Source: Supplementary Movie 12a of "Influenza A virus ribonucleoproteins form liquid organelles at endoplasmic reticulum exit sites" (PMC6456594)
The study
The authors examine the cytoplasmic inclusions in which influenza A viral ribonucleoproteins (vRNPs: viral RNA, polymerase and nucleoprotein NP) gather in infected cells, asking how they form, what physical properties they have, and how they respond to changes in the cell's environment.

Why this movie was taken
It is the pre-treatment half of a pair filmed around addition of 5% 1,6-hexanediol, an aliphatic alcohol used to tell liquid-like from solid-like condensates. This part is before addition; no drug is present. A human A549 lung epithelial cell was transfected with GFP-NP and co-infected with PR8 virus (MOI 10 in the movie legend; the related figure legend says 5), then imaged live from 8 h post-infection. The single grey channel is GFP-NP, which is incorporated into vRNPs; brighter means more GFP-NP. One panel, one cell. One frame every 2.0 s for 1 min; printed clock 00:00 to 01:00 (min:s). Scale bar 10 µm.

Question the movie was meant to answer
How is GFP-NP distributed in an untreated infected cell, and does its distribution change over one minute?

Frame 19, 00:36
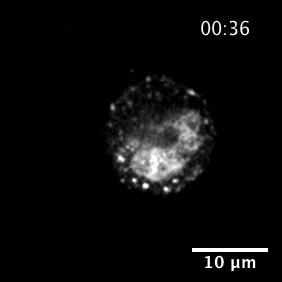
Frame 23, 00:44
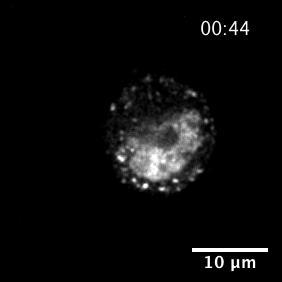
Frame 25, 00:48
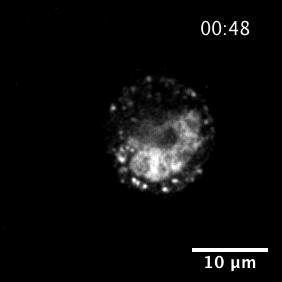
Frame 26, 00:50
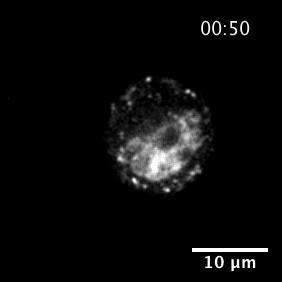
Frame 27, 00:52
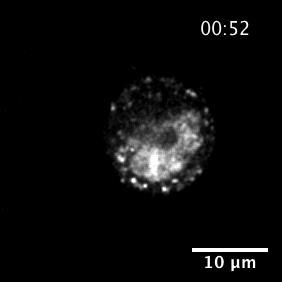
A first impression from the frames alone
Apparent split, transfer and fusion between two vRNP-rich inclusions within about 8 s. Seen: the brightest inclusion is drawn out toward its neighbour at 00:46. By 00:48 the neighbour carries a touching second lobe. By 00:52 it is one nearly round, brighter body, while the donor stays smaller to 01:00. My notes put the donor about 30% down and the receiver about 40% up, with no loss from the pair. Inference: a piece left one inclusion and coalesced with another, so vRNPs could be handed over in packets between long-lived bodies. That is one possible route for mixing genome segments. Liquid-like fusion and division of viral inclusions is known; the directional size reversal between stationary neighbours is the notable part.

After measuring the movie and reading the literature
A flu inclusion seems to feed its neighbour
In one cell, and once, a piece of an influenza-genome droplet appears to break off and merge within about eight seconds with a neighbour 1.7 micrometres away, which ends up the brighter of the two; the authors already describe this kind of exchange.

Two tests that would settle this, labelled donor material and fast volumes, cannot be run on this movie, and a statistical test for excess neighbour-to-neighbour transfer came out negative. What follows is one event in one cell.

Two bright GFP-NP inclusions sit about 1.7 µm apart in the thin cytoplasm beside the nucleus. For 44 s the lower one is the brighter. It then elongates toward its neighbour (00:46), a bright lobe appears against the neighbour (00:48), and by 00:52 the neighbour is one compact, brighter body while the lower one is small; this lasts to 01:00. A kymograph shows a single oblique trail.

The first reader's numbers hold: raw sums fall 33% in the donor, rise 40% in the receiver, and the region changes by 6%. Clipping hid part of the donor's brightness; a clipping-aware fit gives about -46% and +60%. Nuclear signal and position are steady. Frame 26 is a cell-wide focus jump and gives no timing, but the change begins before it and persists after.

Other results cut against a confident reading. Signal between the bodies rises before the donor changes, so a satellite may supply part of the receiver's gain; that signal also fluctuates earlier, so a lasting thread is not shown. Elsewhere in this cell single spots change by -36% and +72% with no partner identified. Opposite steps of 20% or more are equally rare in near and far pairs, 7 of 662 against 49 of 4554 over four movies.

I still favour partial fission, transfer and fusion (about 70%), because the shape changes point from one body to the other and the budget closes. The main rival, about 25%, is an unrelated body arriving as the donor shrinks or leaves focus. Motor pulling and genome mixing are untested.

The full pattern was found in none of four other movies inspected. Movie 7 has a slow, unbalanced analogue; the nocodazole movie has no such steps in near pairs, but none in far pairs either, so it is uninformative. Movie 24 was not viewed.

The behaviour is in the source paper: 'Small Material Transfer' in Supplementary Fig. 1, fusion and fission in Fig. 2, piecewise exchange in Fig. 10, and donating and receiving inclusions in the reviewer reply. Fig. 3a shows this movie only for another area. Later work sees Rab11A foci splitting from and merging into stalled foci and proposes vRNP exchange by fusion and fission. What remains new is one measured hand-over that reverses which inclusion is brighter.

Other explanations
1. Coincidence: an independent third inclusion, perhaps the satellite, enters from another plane and joins the receiver while the donor shrinks or leaves focus, about 25%. For: the satellite brightens before the donor changes; equally large unpartnered changes occur in this cell; near/far pairs show no difference. Against: donor elongates toward the receiver, trail is continuous, budget closes.
2. Global focus change alone, about 3%. For: frame 26 is a real focus jump. Against: change starts two frames earlier and persists; nuclear mean and control spot (176,180) return to earlier values.
3. Gradual exchange or ripening, about 2%. Against: step within 8 s with a discrete visible lobe.
A Rab11 vesicle cluster moving between the bodies, rather than a liquid pinch, is a mechanism compatible with the best explanation or rival 1; GFP-NP alone cannot separate them.

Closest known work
Nearest: PMC6456594 (source, opened): same system, fusion, fission and 'small material transfer' pictured; no two-body budget and not this event. 
PMC6946661 (passages opened): Rab11A foci merging into or splitting from already-stalled foci, suggested to aid segment interactions; Rab11A label. 
PMC10695400 (passages opened): inclusions exchange material by ER-supported fusion/fission, proposed to promote vRNP exchange and genome assembly; the first reader's functional idea. 
PMC10154025 (passages opened): fusion/fission videos and coalescence times. 
PMC3946384 (abstract only, a check, not opened): assembly intermediates fuse in the cytoplasm. 
Left as new: one measured hand-over in which the brightness order of two resident inclusions reverses.

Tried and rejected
Focus artefact: true for frame 26 only. Bleaching and drift: rejected (nuclear mean flat, under 1 px). Saturation: present, understates donor loss, handled by a clipped fit. Frames 2-3 low correlation: drawn box. Excess of opposite steps in near pairs: tested, not found (7/662 vs 49/4554 pooled at >=20%; main 1/58 vs 3/366 at >=25%), so no claim of frequency. Nocodazole as negative control: uninformative (0/92 near, 0/372 far). Fusion with the satellite alone: does not explain the donor's loss unless that loss is coincidental. Lasting thread: not shown, the gap signal fluctuates. Generality in 12b: no convincing case.

